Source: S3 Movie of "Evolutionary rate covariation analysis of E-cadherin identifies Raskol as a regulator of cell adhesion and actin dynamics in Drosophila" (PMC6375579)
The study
The authors use evolutionary comparison of proteins to pick candidate partners of Drosophila E-cadherin, then knock them down by RNAi in border cells. These are a group of 6-8 follicle cells that leave the anterior follicular epithelium of the egg chamber and migrate together towards the oocyte, carrying two central polar cells. One candidate is CG42684 (raskol), which encodes a predicted GTPase activating protein.

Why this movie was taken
It is one of the live recordings of egg chambers with raskol RNAi; a control RNAi movie is separate. slbo-GAL4 drives raskol RNAi and lifeact-GFP, which labels F-actin (shown in grey), in border cells. Ovaries were dissected and filmed in culture medium by confocal microscopy, as 20 µm z-stacks with 1 µm steps, every 2 min; 16 frames would span about 30 min. Single panel, no printed clock, labels or scale bar; orientation is not stated.

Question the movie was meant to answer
When raskol is knocked down, how do the border cells behave over time with respect to the epithelium and to each other, and where is F-actin seen?

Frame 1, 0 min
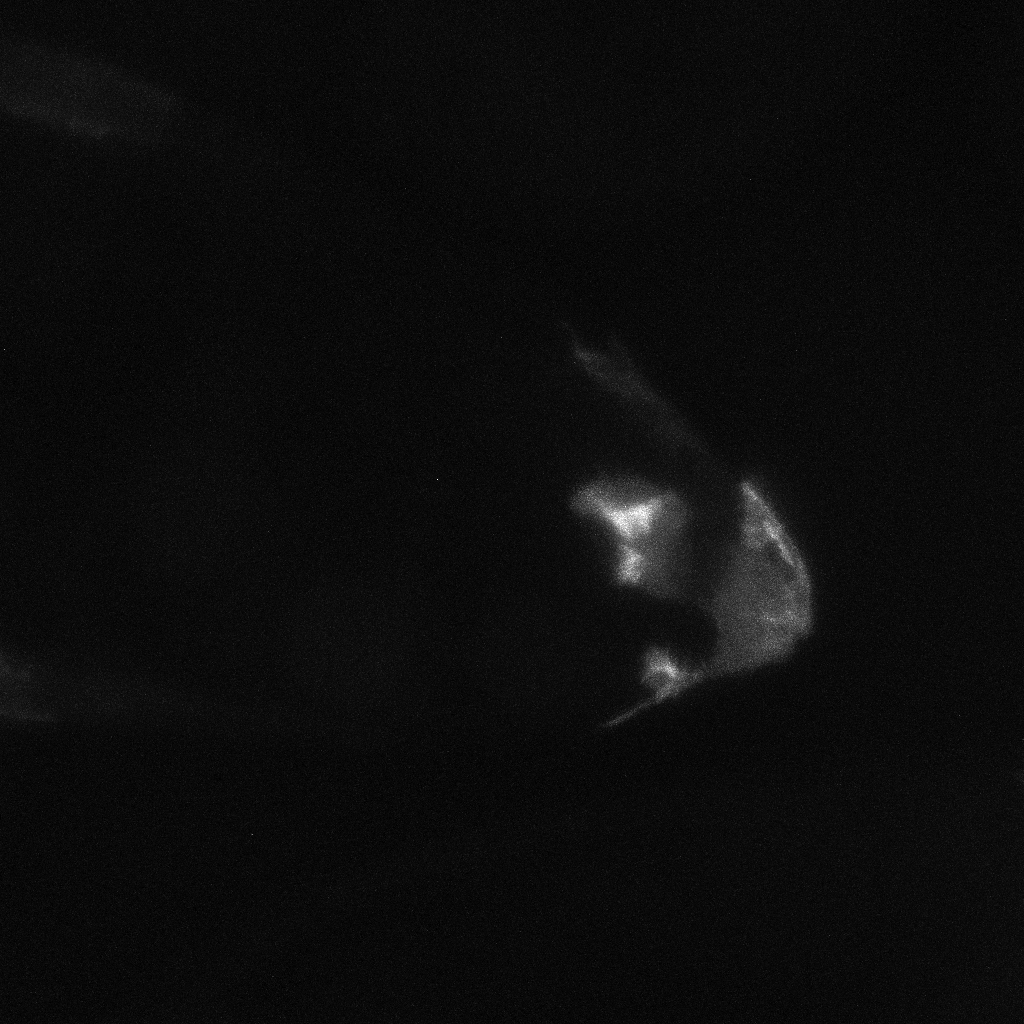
Border cells are follicle cells that the polar cells recruit through JAK/STAT signalling, which switches on slbo. They normally round up, detach from the anterior epithelium and squeeze between nurse cells toward the oocyte. Oocyte-derived ligands acting on PVR and EGFR bias Rac-driven actin protrusion to the front. E-cadherin gives grip on nurse cells and holds the border cells to each other and to the polar cells. Raskol, a predicted GTPase activating protein, might restrain a small GTPase in this circuit, so its knockdown tests whether the cells can leave the epithelium, stay together and place their F-actin properly.

The egg chamber's anterior pole is probably the curved, lifeact-labelled epithelium at right. The faint follicle cells at the far left may be centripetal cells near the oocyte, which would make leftward the migration route. The border cells seem to be at or just after delamination: one group sits slightly inside the pole, with only dim signal between it and the epithelium, while another labelled cell still clings to the epithelial edge. F-actin is concentrated in a branched patch inside the group, perhaps at cell contacts, rather than in a long leading protrusion. A single frame cannot tell whether the separated cells belong to one cluster, or whether detachment is delayed.

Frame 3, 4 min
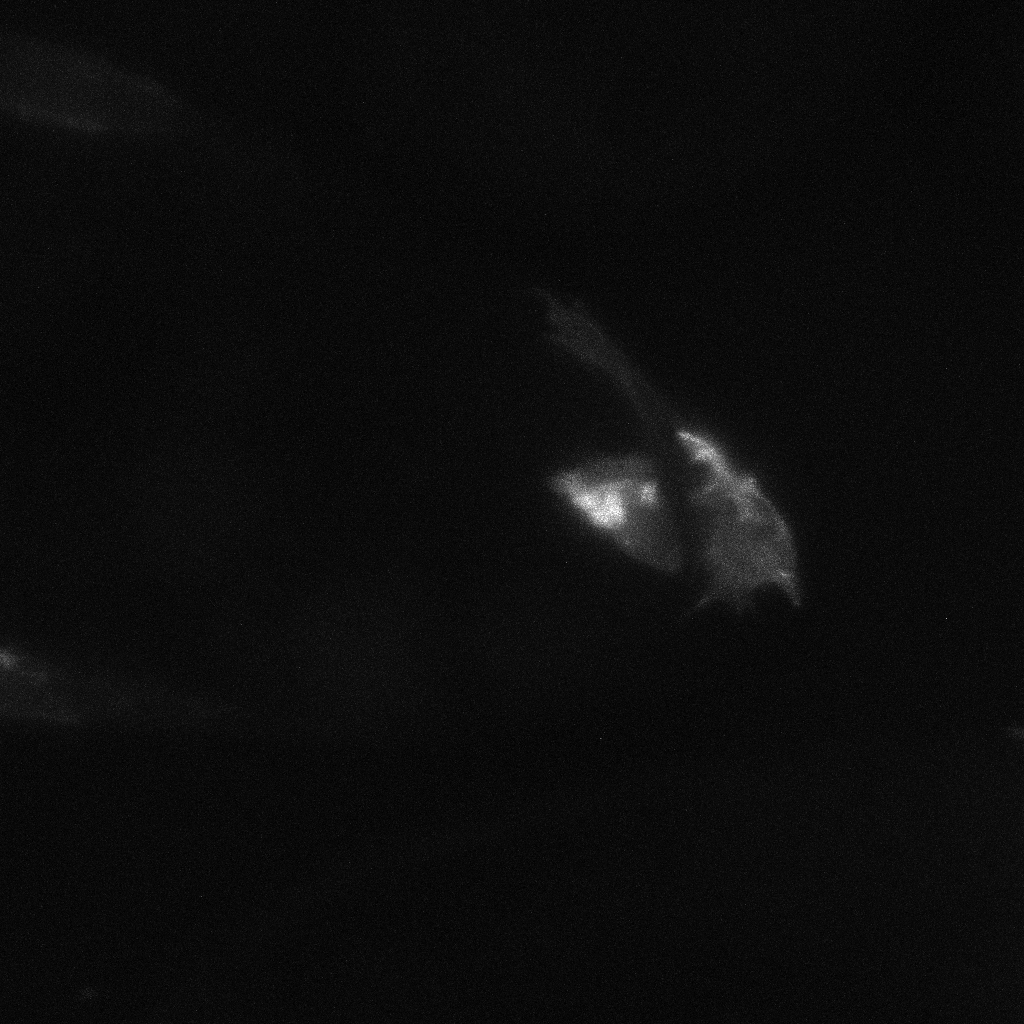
The border cells have not clearly advanced. The group stays just inside the anterior epithelium, and a narrow dim gap, with no obvious bright tether, still separates them. Its tip shifts about a fifth of the group's length toward the presumed oocyte side, but the epithelium and the thin stretched follicle cell shift the same way, so this is probably movement of the whole anterior end rather than migration.

Within the group, F-actin goes from a branched patch to a compact mass with a small separate spot, and the group becomes wedge-shaped without extending a long protrusion. Local actomyosin contraction or rearranged cell contacts could do this, as could a different view of the same contacts.

The F-actin-rich cell on the epithelial edge is gone by 2 min, and the epithelial arm beside it shortens until only short spikes remain at 4 min. The two nurse-cell nuclei farther from the pole stay in place and just as distinct, which argues against a focal shift of the whole chamber. The nucleus nearest the pole moves sideways with the epithelium, so the anterior end is probably turning locally, though the arm could also be retracting. The lost cell is not seen to join the group, so its disappearance is not evidence of detachment or of a raskol phenotype.

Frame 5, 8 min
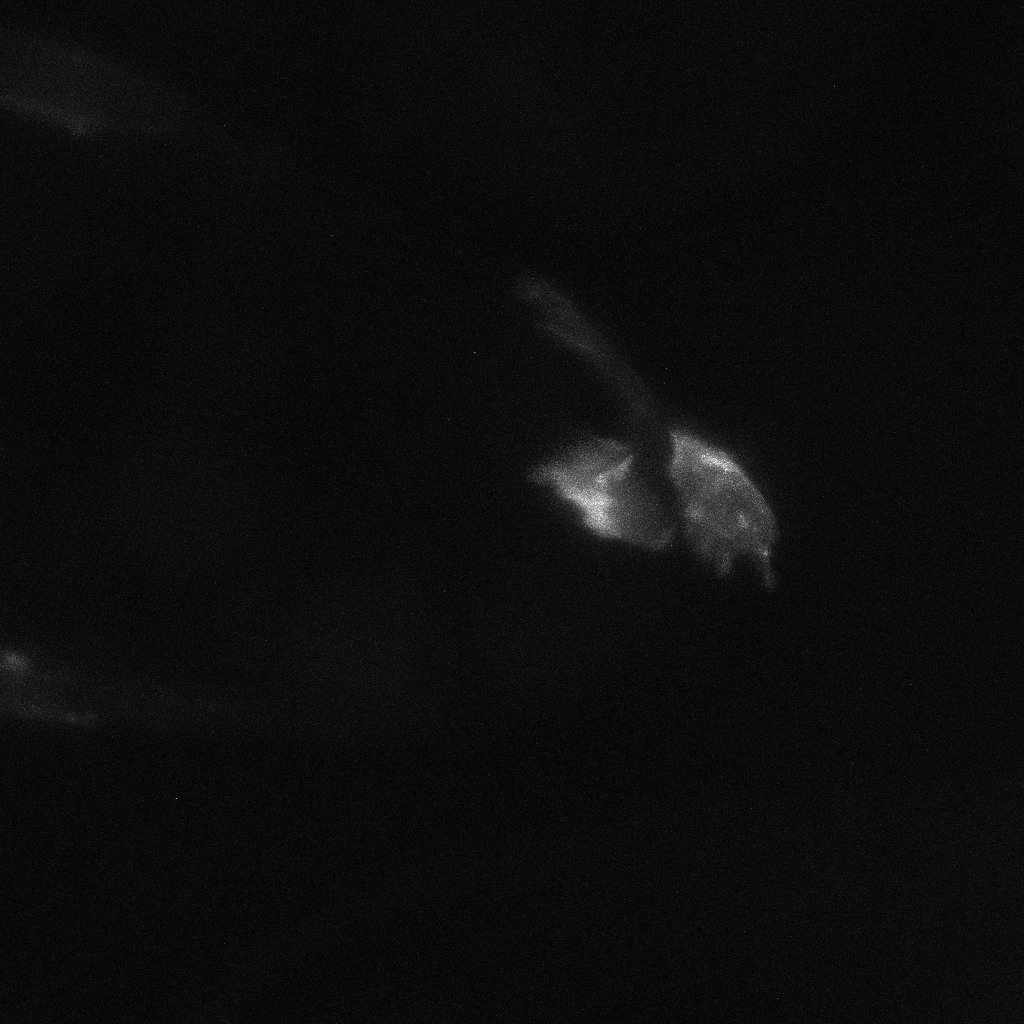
The border cells are remodelling their actin in place and gaining no ground. The group's tip shifts again toward the presumed oocyte side, but the anterior epithelium and the thin stretched follicle cell move about as far, so this is still motion of the chamber's anterior end. The gap behind the group does not widen. Its lower part narrows, bringing the rear of the group almost against the epithelium.

Within the group, the compact F-actin mass opens by 6 min into a branched line that persists at 8 min. This recalls the first frame and favours actin lining contacts between adjoining cells over lasting contraction, though a changed viewing angle remains possible. The front and flank become slightly jagged, perhaps from short protrusions, but no long leading one forms.

The epithelial cells' spiky margin is reduced to two or three short projections, the outermost still a sharp spike, and F-actin forms a streak along their outer edge with a few puncta inside. Retraction or local turning of the anterior end could explain this. Eight minutes is too short to attribute the lack of advance to raskol loss.

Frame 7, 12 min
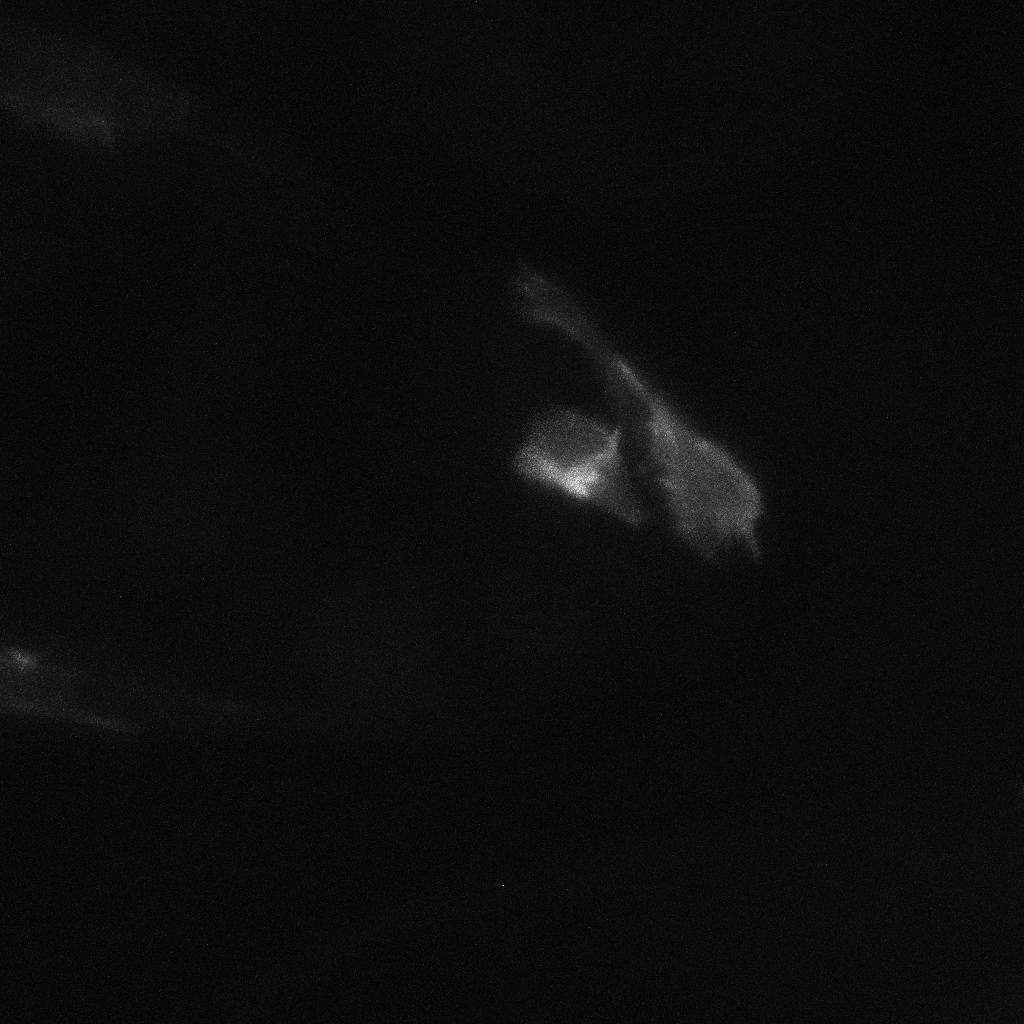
The border cells keep F-actin at what are probably their shared contacts and along one flank, and still make no clear advance. The actin line now forms a clear V, running along the lower flank and up to the rear corner, brightest at the bend. It outlines a rounded, dim-centred front cell against a dimmer, tapering rear part. Its persistence since 6 min strengthens the contact interpretation, although cortical actin could add to the flank signal. The pointed front has become blunt, so the earlier tip was not a sustained leading protrusion.

The epithelium and stretched follicle cell drift along with the group. The gap narrows at one end and opens at the other, suggesting tilting rather than detachment.

The epithelial cells appear to extend a narrow, F-actin-bearing process by 10 min, and by 12 min it looks continuous with the stretched cell. Meanwhile their bright outer edge and puncta fade. Active spreading is possible, but such a joint change could equally come from the chamber rolling or overlap in projection.

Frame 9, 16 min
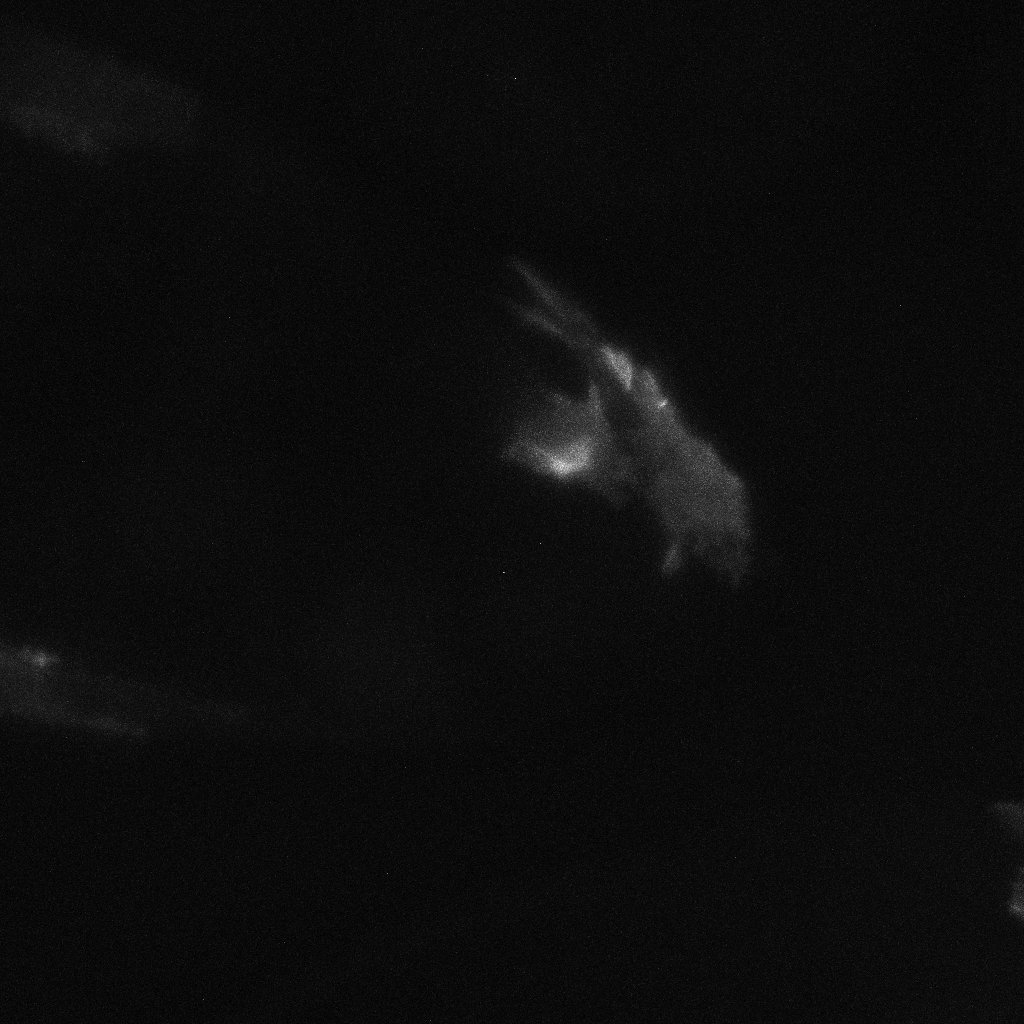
The border cells still make no headway and have not separated further from the epithelium. The group and the anterior epithelium shift together toward the presumed oocyte side, and dim signal now bridges the lower part of the gap, so the group's rear overlaps or touches the epithelium. Real contact would fit incomplete detachment, but overlap in projection is equally possible.

F-actin stays brightest at the bend of the V while its flank dims and the front cell blurs, perhaps because the group is tilting. At the rear corner, the cells sharpen a short spike pointing along the gap, not toward the oocyte. It could be a small protrusion or a contact seen edge-on.

The epithelial process proves less simple than a single spreading arm: its far end splits into two thin strands, while F-actin gathers in wedge-shaped patches at its base. An inward hook there at 14 min is gone by 16 min. The follicle cells near the presumed oocyte have shifted the opposite way. Since the start, a mid-chamber nurse-cell nucleus has moved about a quarter of the group's length toward the pole, and the nucleus nearest the pole has moved nearly half a group length sideways. The chamber is therefore deforming or tilting, not simply drifting. Labelled cells also slide into view beyond a dark band, within a separate faint outline; they probably belong to a neighbouring egg chamber, not to this one.

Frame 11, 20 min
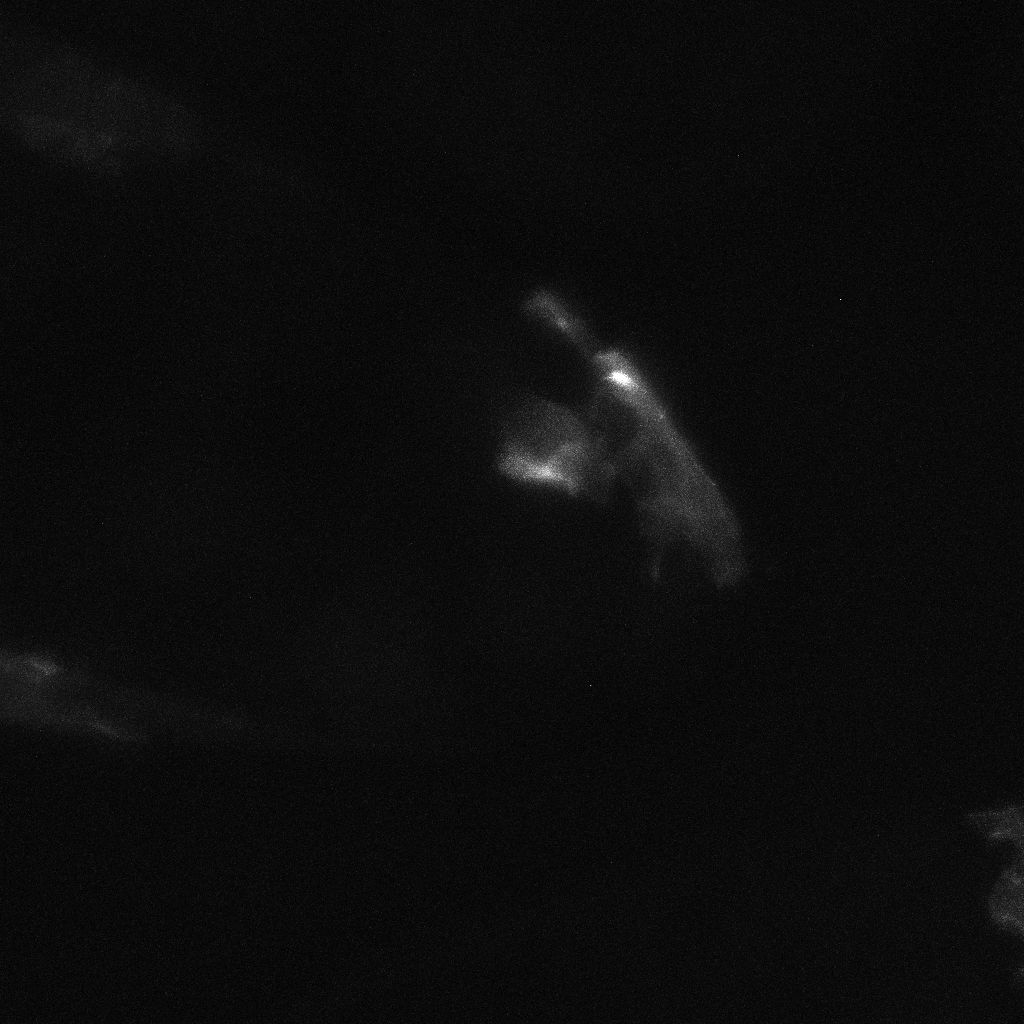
The border cells still do not advance, even though the drift of the anterior end has nearly stopped: the group's front stays almost level while its F-actin is redistributed. The V's rear arm brightens at 18 min and then fades, while F-actin along the lower flank forms a broad band reaching the front corner. That could be cortical contraction or a reoriented contact, but no long protrusion follows. The rear spike is gone by 18 min, so it was transient or seen only at one angle.

The signal bridging the lower gap thins, whereas faint strands now span its upper part, linking the group's rear to the epithelium. The shifting bridge weakens the case for one stable attachment, though thin tethers remain possible.

The epithelial cells concentrate F-actin into a streak, then an intense focus at the process base. The two strands give way to one shorter, blunt-ended process, and the epithelium narrows. Retraction with local contraction is plausible, but tilting could stack actin edge-on. The neighbouring chamber's labelled cells slide further into view, so the tissues are still moving against each other.

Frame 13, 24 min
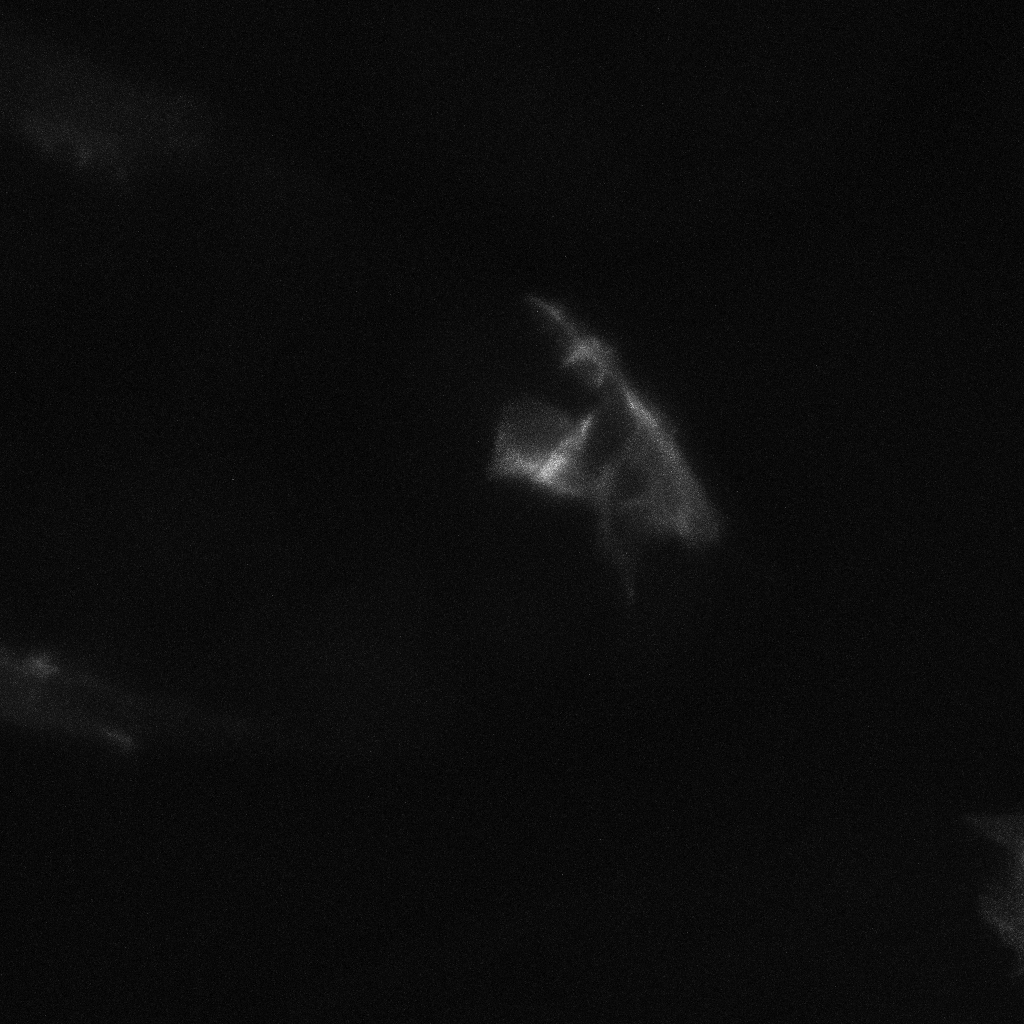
The border cells still gain no clear ground, and their rear now looks joined to the epithelium. The group's front edges only slightly toward the presumed oocyte side while the epithelium's far end shifts further the same way, so the space between them narrows. By 22 min dim signal fills much of that space, and by 24 min F-actin strands frame dark, rounded compartments there. The earlier "gap" may therefore hold weakly labelled or unlabelled cells, perhaps including polar cells, rather than marking detachment. Overlap in projection remains possible.

Within the group, the V's rear arm returns as a sharp line reaching the rear corner. A persistent cell contact whose visibility varies with tilt would do this, as would a cortical cable that forms and fades. The front squares off without a long protrusion.

The epithelial cells' intense focus breaks into jagged lines by 22 min, then an inward-hooking arch. This could be a brief contraction relaxing or folded actin turning into view. The thin spike on their inner side lengthens, pointing across the chamber rather than along the presumed migration route. The nurse-cell nuclei farther back start to fade while another dim, probably nurse-cell, nucleus shows beside the epithelium. The chamber is therefore probably still turning in depth, which makes the turning explanations more likely.

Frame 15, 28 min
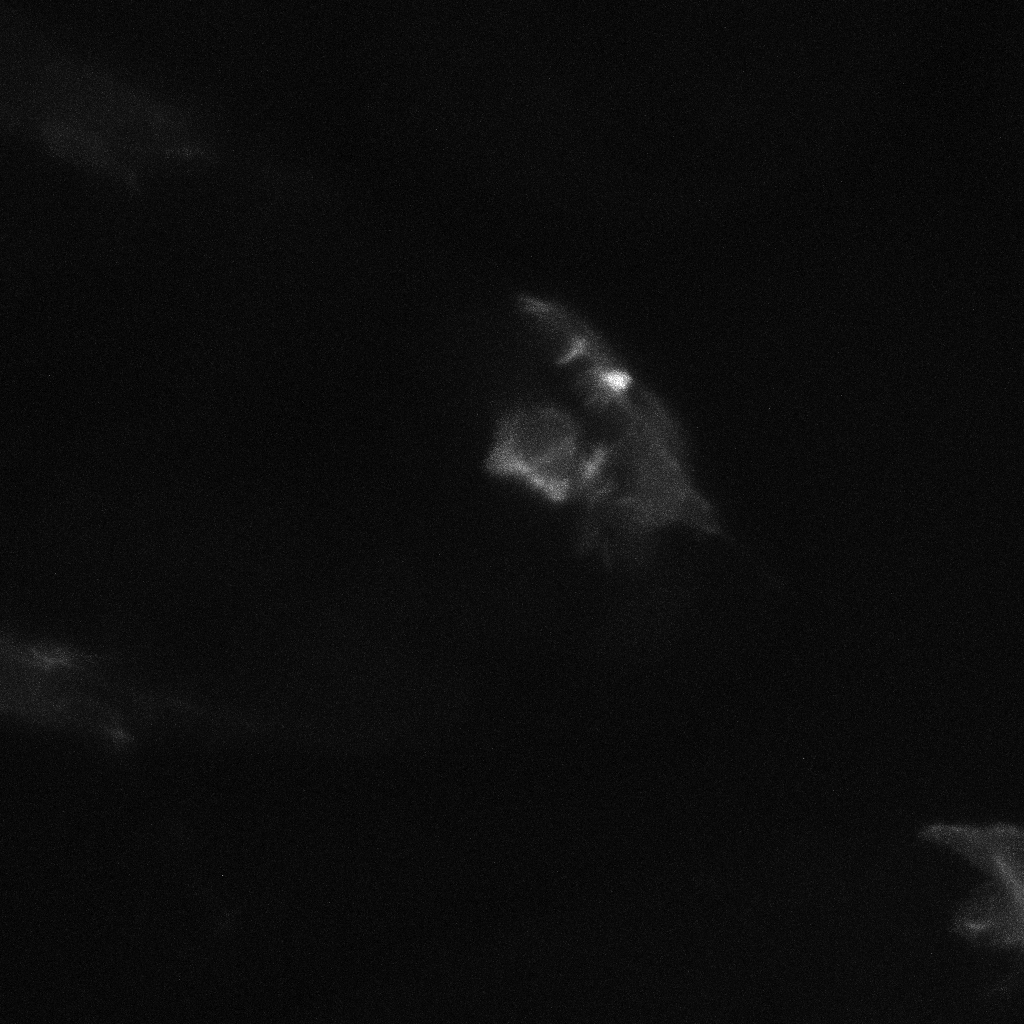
The border cells still make no headway, and their front stays level. They keep F-actin along the lower flank, while the V's rear arm fades by 26 min, so it may be a transient cortical cable or a contact that tilts out of view. A rounded front cell remains, with a dim centre and a faint cortical rim.

Behind the front cell, F-actin strands again bridge to the epithelium at 26 min. By 28 min a short bar lies there, separated from the front cell by a thin dark line. The cells may be loosening from one another, but one frame of tilt could look the same. Tilt is a real concern: the nurse-cell nuclei farther back lose their sharp outlines and about half their contrast, while the one beside the epithelium becomes clearer, as expected if the chamber turns within the imaged volume. Declining germline health in culture could also blur them.

The epithelial cells' F-actin runs as a sharp line at 26 min, then gives way to an intense focus and a small bar. A similar focus appeared in nearly the same place at 20 min, so repeated local contraction is plausible, as is folded actin turning edge-on. Their inner spike shortens and fades.

Across 28 min the group shows no clear detachment. Wild-type clusters also jiggle in place for the last 30 min before delaminating, though they almost always carry a front extension then [PMC9519887]. Staying put is therefore not in itself a delay; the missing long extension is the more suggestive feature, and only stage-matched controls can tie it to raskol.

